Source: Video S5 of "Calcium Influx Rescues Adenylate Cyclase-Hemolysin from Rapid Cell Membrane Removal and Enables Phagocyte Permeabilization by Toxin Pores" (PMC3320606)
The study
The authors add fluorescently labelled CyaA variants to phagocytes, follow where the protein goes over time by live imaging, and compare this with measurements of calcium entry, potassium loss and cell lysis.

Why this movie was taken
It follows CyaA-ΔAC, a variant lacking the adenylate cyclase enzyme domain (residues 1–373 deleted) but retaining the pore-forming part. Cells are living J774A.1 mouse macrophage-like cells in a glass-bottom dish at 37°C, given 5 µg/ml CyaA-ΔAC labelled with Alexa Fluor 488. Green is the labelled toxin protein; there is no separate membrane, nucleus or organelle marker. No inhibitor is named for this movie; a companion movie (Video S6) uses the same protein with 2-deoxyglucose and sodium azide. Single panel, fluorescence microscope, 60× oil objective. The printed clock runs from 3.6 to 20.0 min of incubation; 20 frames, so about 0.9 min apart on average. No scale bar is seen in the first and last frames.

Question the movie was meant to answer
Where is the labelled CyaA-ΔAC in or on the cells, and does its distribution change during the incubation, and how fast?

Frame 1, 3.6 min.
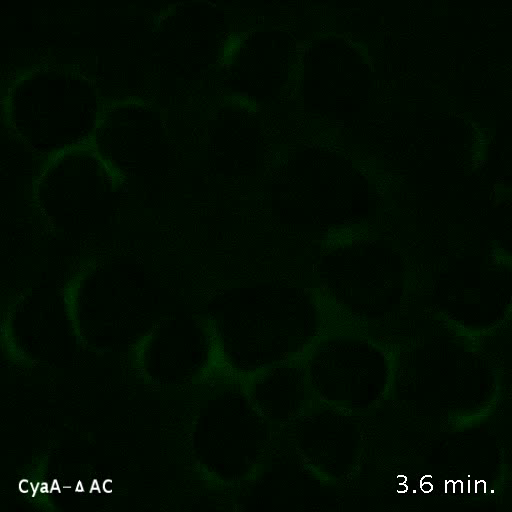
CyaA-ΔAC is loading onto the surface of the macrophages, and at 3.6 min little or none is detectable inside them. In other work, CyaA docks on the integrin CD11b/CD18 (complement receptor 3), abundant on phagocytes, and its acylated hydrophobic segments then insert into the plasma membrane. Full-length toxin delivers its cyclase across the membrane to make cAMP, while other molecules form small cation-selective pores that leak potassium. Without the cyclase domain, this variant cannot make cAMP but can still form pores. Macrophages also constantly internalise membrane, so bound toxin could stay at the surface and keep permeabilising it, or be carried inward. The movie tests which happens, and how fast.

The labelled protein outlines many cells as faint, incomplete rims around dark interiors, with no clear intracellular spots. That fits early surface binding, though weak internal signal could be below detection. The toxin is strongest along some cell edges and where neighbours abut, probably because two membranes lie close together there; ruffled membrane or toxin held in narrow clefts could also contribute. The patchiness may partly reflect where the focal plane cuts each cell, so it does not yet show receptor clustering. Pore activity itself is not visible with this label.

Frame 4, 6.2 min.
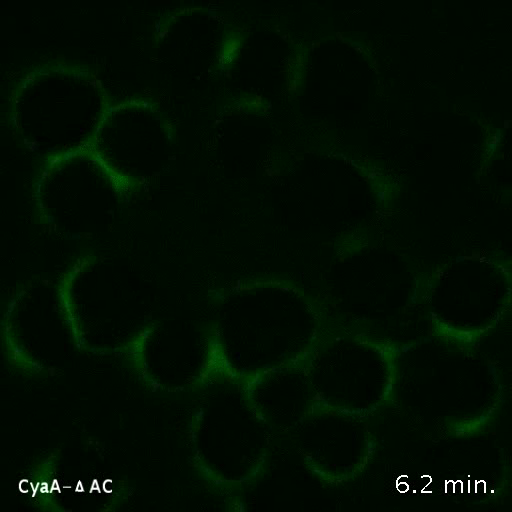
The macrophages are still taking CyaA-ΔAC onto their surface faster than they remove it. Between 3.6 and 6.2 min the toxin signal climbs steadily, and several broken arcs extend into nearly closed rims, while the cell-free areas stay dark. The gain is therefore mostly cell-associated protein, not more free toxin in the medium. Binding has not visibly levelled off, so docking sites, probably CD11b/CD18, are presumably still filling; slight refocusing may sharpen some rims but would not easily explain a rise across so many cells.

The edges and contacts that were strongest at 3.6 min mostly remain so, with toxin thickest in the wedges where cells meet. That supports closely apposed or folded membrane there, without excluding local receptor enrichment. Some cells stay weakly labelled, perhaps from lower receptor density or their height relative to the focal plane.

Interiors remain dark, with no distinct vesicle-like spots. Any uptake so far is below detection, leaving most of the detectable toxin at the surface.

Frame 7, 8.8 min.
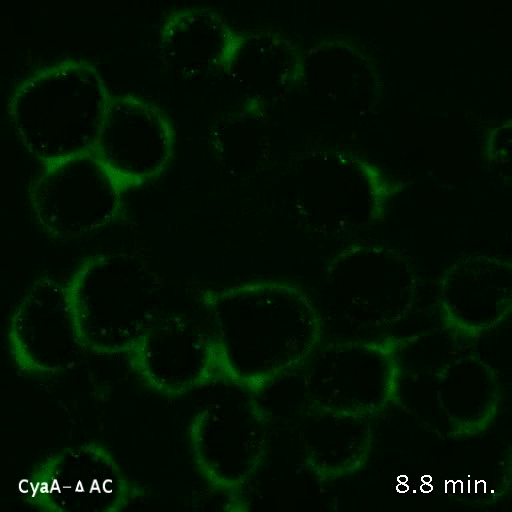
The macrophages now appear to be starting to internalise CyaA-ΔAC while still loading it onto their surface. From about 7.1 min, faint specks of toxin appear just inside the rims of a few cells, and by 8.8 min they dot the periphery of many, mostly close beneath the membrane and with little sign of gathering deeper. That is what early endocytic vesicles pinching off labelled membrane would look like, but position alone cannot settle it: in the companion movie of energy-depleted macrophages, similar specks also form along the rims at this time. Some of them may therefore be toxin gathered in surface patches, or in pits that have not yet pinched off. Completed uptake would remove pores from the surface and so limit further potassium leak, though neither the pores nor the leak is visible here.

Rims and the wedges between cells keep brightening, so binding still outpaces removal and most toxin remains at the surface. Cells differ: some show several puncta, others almost none, perhaps reflecting toxin load or focal height. A slight focus shift may have helped reveal the specks.

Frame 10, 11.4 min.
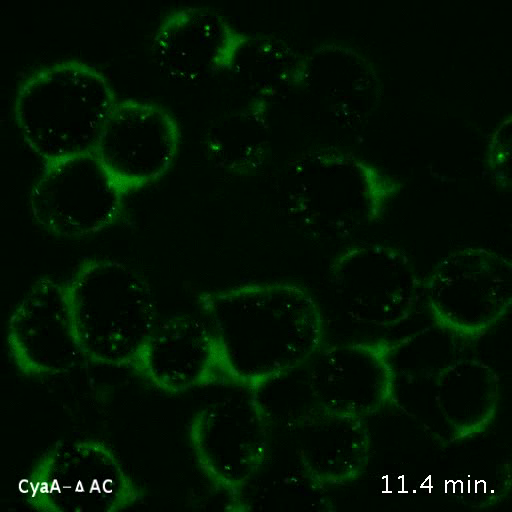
Internalisation of CyaA-ΔAC has become widespread: between 8.8 and 11.4 min most macrophages gain toxin-bearing puncta, which grow more numerous and brighter at each step, most clearly from about 10.5 min. Many now lie clearly inside the rim, and some gather in small groups in the cytoplasm. This strengthens the endocytosis reading over surface clusters or folds, although membrane just above or below the focal plane could still contribute some spots. The brighter puncta probably reflect early endosomes fusing and collecting toxin from several vesicles, but individual vesicles move too far between frames to follow such fusions.

The large dark area left in many cells is probably the nucleus, and the toxin shows no diffuse cytosolic signal, as expected if it stays membrane-bound or enclosed.

Rims and intercellular wedges stay strong but brighten less than the puncta, so uptake is now the faster-changing process, while continued binding probably replenishes the surface. Some cells still contain few puncta.

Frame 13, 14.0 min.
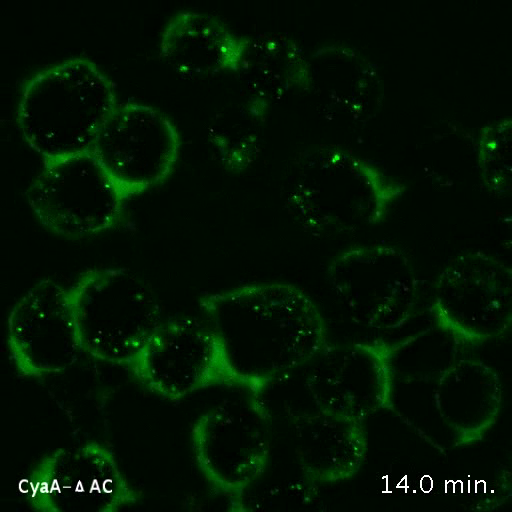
The macrophages keep internalising CyaA-ΔAC, and its compartments become both more numerous and brighter while surface loading slows. Between 11.4 and 14.0 min the detectable puncta increase by about a third and the bright ones roughly double; the angular cell alone goes from about twenty to more than thirty. In the larger cell of the touching pair, the brightest puncta group on one side of the dark, probably nuclear, region. This is what sorting endosomes would do as they receive more vesicles and perhaps fuse, though clustering of unfused vesicles below the resolution limit, or endosomes drifting into focus, could contribute.

Most rims and intercellular wedges still brighten, by roughly a sixth on average, although a few rims stay level or fade slightly. Binding therefore still slightly exceeds removal, and a large surface pool remains that could still form pores. Cells differ: one rounded cell joined to its neighbours by thin processes has a weak rim with one bright crescent and only a couple of faint specks, whereas a nearby round cell with an equally weak rim already holds a dozen or so puncta. Surface toxin alone therefore does not predict visible uptake. No diffuse cytosolic signal appears, so the detectable internal toxin still looks confined to vesicles.

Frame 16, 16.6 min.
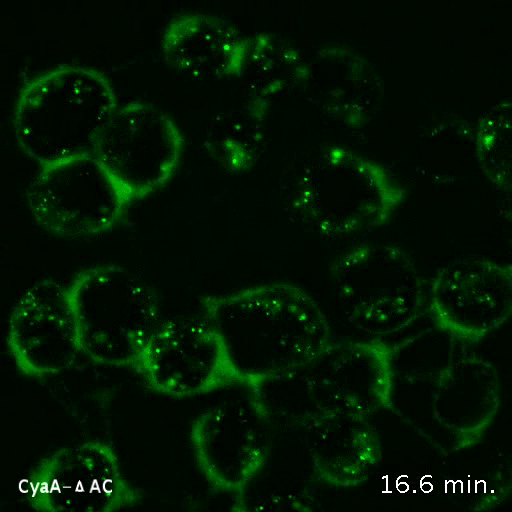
The macrophages keep moving CyaA-ΔAC inward, and their toxin-bearing compartments again increase in both number and brightness, by about a third in number with nearly twice as many bright ones as at 14.0 min. In the large angular cell, faint specks give way by 15.7 to 16.6 min to a row of bright, partly enlarged bodies in the cytoplasm between the rim and the dark, probably nuclear, region. Several neighbours fill similarly. Continued vesicle delivery into growing endosomes fits best, though tight clusters or refocusing could add to apparent size.

Rims gain only slightly and intercellular wedges hold overall, some dimming as the cells shift, while internal toxin rises. The surface pool is therefore probably being replenished from the medium or by recycling, which this label cannot separate, and pores there could persist. The rounded cell with few puncta gains only several dim specks and no bright bodies, suggesting slow or weak uptake. There is still no diffuse cytosolic signal to suggest that toxin has escaped its compartments.

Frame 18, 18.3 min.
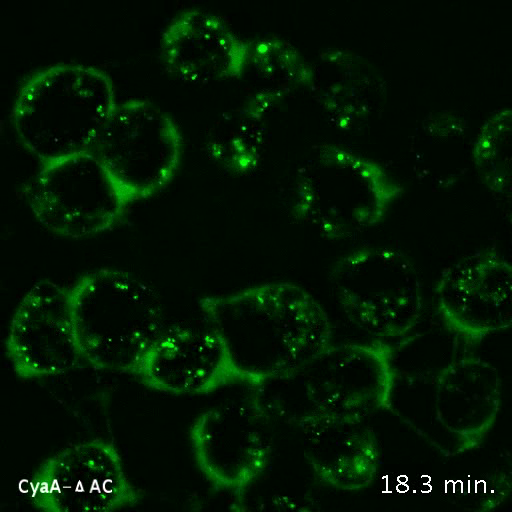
The macrophages go on accumulating CyaA-ΔAC in internal compartments while visibly rearranging it. Between 16.6 and 18.3 min the signal held in puncta rises by about a fifth, as fast as before, mostly because existing bodies become brighter. Puncta also change position and grouping between successive frames, as expected of endosomes travelling along the cytoskeleton and meeting or separating, though vesicles crossing the focal plane would look similar. The outcome differs between cells. In the small cell wedged beside the angular one, some of the scattered spots gather by 18.3 min into a compact, lobed bright cluster, which looks like several endosomes touching more than one fused body. One upper cell now has a dominant round bright body, which could be a fused endosome. In the angular cell, the bright row seen at 16.6 min breaks into dimmer specks crowded on one side of the probable nucleus, with little change in their total, so its toxin has been redistributed and not lost.

Rims and intercellular wedges hold, leaving substantial toxin at the surface, where it could still form pores. The rounded cell with few puncta still shows only dim specks, so its uptake is perhaps delayed or weak, but not absent.

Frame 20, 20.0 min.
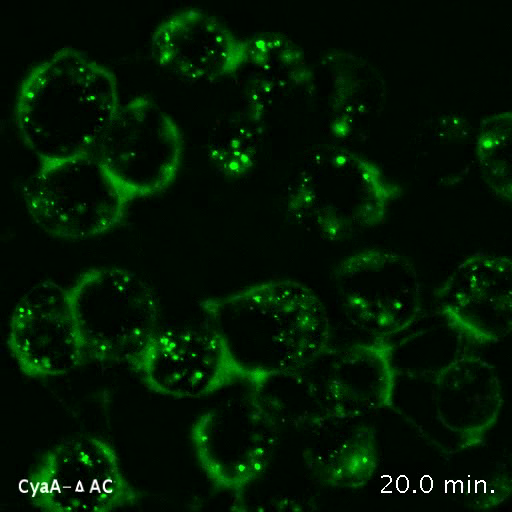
The macrophages keep reshuffling CyaA-ΔAC among internal compartments, with at most a modest further gain, although the brightest bodies now reach the display limit and could hide some. In the small wedged cell, the compact cluster opens by 19.1 min into distinct neighbouring bodies and is a lobed, touching group again at 20.0 min, as expected of separate endosomes that meet and part without a lasting fusion. In the round cell beyond the angular one, scattered specks instead give way to fewer, larger bodies with little change in their total, consistent with endosomes merging or clustering, or moving into focus. The uppermost of the three clustered cells pushes out a toxin-coated peak by 20.0 min, suggesting its surface is still active.

Rims and intercellular wedges persist, and the poorly internalising cell shows only faint specks. Over the movie, then, puncta first appeared at about 7 to 9 min and became widespread, with many clearly inside, by 11 min, yet much toxin stayed at the surface, where it could still form pores. Without organelle markers, the puncta's identity and final destination remain open.

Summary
J774A.1 macrophages first collect CyaA-ΔAC on their plasma membrane, then carry part of it inward. In other work, CyaA binds CD11b/CD18, inserts into the membrane and can form cation-selective pores; without its cyclase domain it cannot make cAMP, and it keeps its pore-forming activity but no longer promotes calcium entry [PMC2869314]. At 3.6 min the toxin forms faint, incomplete rims, which strengthen and extend through 8.8 min as binding outpaces removal. Small puncta appear beneath the membrane in a few cells at about 7 min and in many by 8.8 min. Most cells contain them by 11.4 min, many now clearly inside the rim, and they grow brighter and more numerous through 18.3 min, probably as endosomes receive more vesicles. Only between 18.3 and 20.0 min does rearrangement become more obvious than net gain. Rims brighten ever more slowly and level off at about 16 to 17 min, persisting to the end, so binding or recycling probably offsets uptake by then. Toxin left at the surface could still form pores, while uptake would remove some, but pore activity is not visible here.

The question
Partly answered. CyaA-ΔAC clearly redistributes, from almost only the cell surface (3.6 min) to the surface plus intracellular-looking puncta (14.0, 16.6 and 20.0 min). The change begins at about 7 to 9 min and is widespread by about 11 min, so it takes minutes, although substantial toxin remains peripheral at 20.0 min and cells differ. The companion movie with 2-deoxyglucose and azide helps interpret this: there the toxin also loads the surface and forms specks along the rims, but few go deeper. At 20.0 min, about 16% of detected puncta lie more than about a third of a cell radius inside the rim here, against about 3% there (nine cells each). The rim specks alone are thus weak evidence of uptake, whereas the deeper puncta probably need cellular energy; that movie is brighter and noisier, so the comparison is approximate. This movie does not identify the compartments, prove that every punctum is internal, or give surface and internal fractions, and focus shifts affect counts. Nor can it relate the movement to calcium entry, potassium loss or lysis.

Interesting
1. CyaA-ΔAC goes inward although, in other work, it cannot promote calcium entry [PMC2869314], so toxin-driven calcium entry is probably not essential for its uptake. In the companion movie of a cyclase-dead toxoid that keeps this domain, the toxin instead stays mostly in bright rims at 20.0 min. Calcium entry might therefore slow uptake, whereas another group found that calcium entry was needed for uptake of whole toxin [PMC3044178]. Moderate confidence, since dye and brightness differ between movies. Calcium imaging with both variants in one dye, with and without an ionophore, would test this.

2. Surface and internal toxin do not track together. The rounded cell beside the thin processes has a weak, crescent-shaped rim and only dim specks, whereas a neighbour with an equally weak rim holds a dozen or so puncta by 14.0 min. Uptake rates may differ, or focal height may mislead. Moderate confidence. Z-stacks with a surface quench and CD11b staining would test this.

3. Toxin stays concentrated in wedges between touching cells from 3.6 to 20.0 min. Folded or apposed membranes, receptor enrichment or trapped protein could explain it. The persistence is clear, the cause uncertain. A membrane dye, CD11b labelling and photobleaching recovery could separate these.

4. Thin labelled processes extend from a lower cell toward or past its neighbours, faintly from about 7 min and clearly by 10.5 min. They may be retraction fibres, filopodia or intercellular bridges; toxin may simply reveal them. I am fairly sure they are cellular, but not that they connect cytoplasms. Actin and membrane labelling, with dye transfer, would test this.

